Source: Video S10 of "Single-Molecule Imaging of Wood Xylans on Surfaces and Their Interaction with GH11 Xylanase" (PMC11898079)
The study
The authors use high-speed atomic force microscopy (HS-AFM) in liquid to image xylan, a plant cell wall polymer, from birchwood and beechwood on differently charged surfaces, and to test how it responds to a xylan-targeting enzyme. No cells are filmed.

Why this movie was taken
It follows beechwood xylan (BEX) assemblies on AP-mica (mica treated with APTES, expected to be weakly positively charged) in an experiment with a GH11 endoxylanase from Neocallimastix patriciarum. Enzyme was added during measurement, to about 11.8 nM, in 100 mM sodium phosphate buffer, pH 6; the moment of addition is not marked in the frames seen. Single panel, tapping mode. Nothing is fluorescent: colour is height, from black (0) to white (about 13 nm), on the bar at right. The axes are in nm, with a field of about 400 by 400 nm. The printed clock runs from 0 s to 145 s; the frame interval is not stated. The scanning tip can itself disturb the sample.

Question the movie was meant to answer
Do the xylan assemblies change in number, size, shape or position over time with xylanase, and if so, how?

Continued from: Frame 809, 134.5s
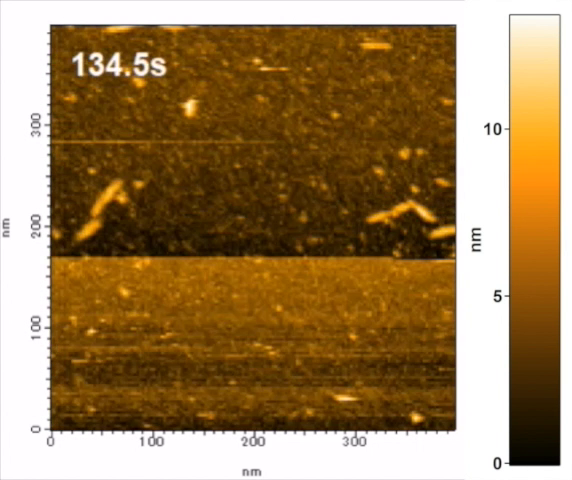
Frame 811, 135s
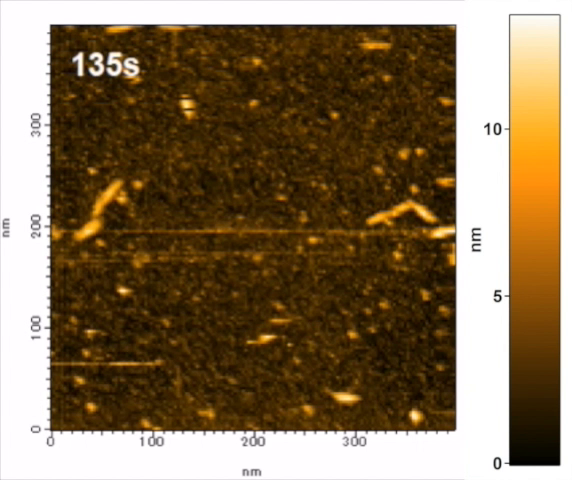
The isolated xylan rod has not vanished. A piece of it, or fragments from it, is still held near its old site. A compact, tapered body about 25 nm long now lies there with a thin streak on one side, and a separate short streak sits roughly 15–20 nm above it. The compact body is about 10 nm from the previous streaks, while nearby particles have not shifted, so this is probably loosened xylan re-adsorbing or swinging back, though a different fragment could have been caught. Splitting by xylanase is possible, but a mobile piece sampled at different moments could also look like two.

At the lower right edge, the short stub is visible again now that the height step has passed, so it was hidden rather than lost. The tethered piece shows narrow gaps but stays in place. The diagonal and angled pairs keep their lengths. The lower diagonal rod looks fuller where a disturbed scan line crosses it, so that is not evidence of growth or enzyme binding.

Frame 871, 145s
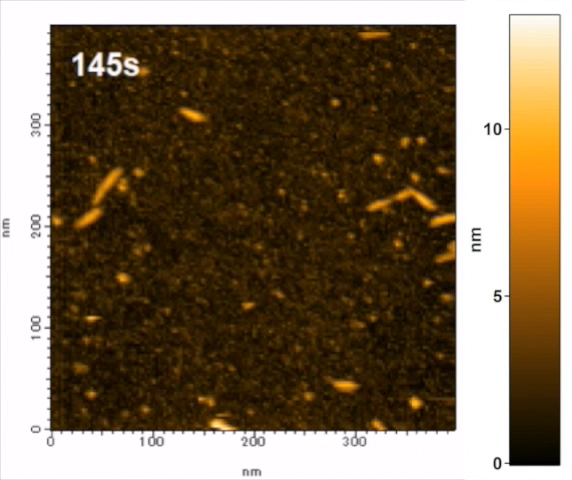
The beechwood xylan ends the movie with fewer rods, while its best-held ones keep their size. The isolated rod's remaining pieces are gone by 135.5 s and do not return, so my "still held" reading at 135 s described only a brief pause; a small particle near the site at 145 s could be a fragment.

The tethered piece leaves its long-held site by 136.5 s. A tilted rod of similar size lies about 20–25 nm nearer the diagonal pair from 137 s, jumps roughly 35 nm sideways at 143–144 s, and is back at that new site by 144.5 s. A single fixed pivot cannot explain this, so it probably releases and re-adsorbs nearby. The right-edge body swells into view, then narrows to a short rod, again fitting movement.

The diagonal pair's lower rod stays turned by about 15° with the gap open, so its joint has opened lastingly while each rod keeps its length. The angled pair holds; the thinner look at 145 s follows a change in the height display. Shared drift brings the bottom-edge piece into view.

Overall, xylan was lost mainly by sudden detachment and rearrangement. Xylanase may have loosened rods, but without an enzyme-free comparison here, tip forces remain as plausible.

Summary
Beechwood xylan chains associate into rods that adsorb to AP-mica, probably helped by their acidic side groups. Rods about 40–80 nm long, some joined into larger clusters, are present at 0 s. Loss is patchy and sudden. The lower-left cluster loses its thick block by 8.5 s, its upright rod by 37 s, its diagonal rod at 52–54 s and its horizontal rod within one scan at 63 s. The upper-right curved assembly gains material, becomes a bent rod and disappears between 90 and 91 s. Loose pieces swing, vanish and return, and one above the diagonal pair probably re-adsorbs repeatedly. The isolated rod holds for over two minutes, then breaks up between 133 and 135.5 s. The angled pair persists to 145 s. Both rods of the diagonal pair do too, but the lower one turns by about 15° at 132.5 s and their joint opens. Attachment strength therefore seems to decide which rods survive. GH11 xylanase cuts within xylan chains and could loosen rods, but tip force could also remove them.

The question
Partly. The assemblies do change: large rods become fewer, and the area they cover falls by roughly half between 20 and 65 s and more slowly afterwards. Loose pieces shift, rotate, join or separate. Change in size is mostly abrupt, through loss of whole rods or segments (52–54, 62.5–63, 90–91 and 133–135.5 s). Apparent thickening and thinning mostly follow the height display, which is apparently stretched in each scan to its tallest feature. Compared at similar display scaling, the isolated rod's footprint stays about the same until near its loss and the diagonal pair's falls only about 5%, so fast uniform digestion is unlikely, while slow thinning of several percent cannot be excluded. In a close-up movie from the same study, a single rod narrowed by about a third in the first minute, so gradual change can be seen at higher magnification; I could not confirm that its conditions match. Whether xylanase causes the losses here is not answered: the time of enzyme addition is unmarked, no enzyme-free control appears in this movie, and the tip disturbs loose material. Detachment is visible; bond cutting is not.

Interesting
First, rods often loosen at ends or junctions before leaving (25–37 s, 133–134 s). These may be weak contacts between otherwise packed bundles. I am moderately sure of the pattern but not its cause. Comparing active, catalytically inactive and no enzyme at several tip forces would separate cutting, binding and pushing.

Second, at 132–135 s the diagonal pair's joint opens and the isolated rod breaks up, both during strongly disturbed scan lines. The turn of the lower rod lasts and neither rod of the pair shortens clearly, so a contact gave way rather than chains being trimmed. I am confident of the turn, and moderately confident of a shared mechanical cause. The joint was always the pair's lowest point, so it may be less ordered and more open to enzyme. Recording tip force and the moment of any injection alongside many joints, with and without enzyme, would test this.

Third, neighbouring rods differ greatly in stability. Differences in acid substitution or local surface charge could explain this; confidence is high for the heterogeneity, low for the explanation. Varying salt, APTES density or xylan acid content, then measuring rod lifetimes, would test it.

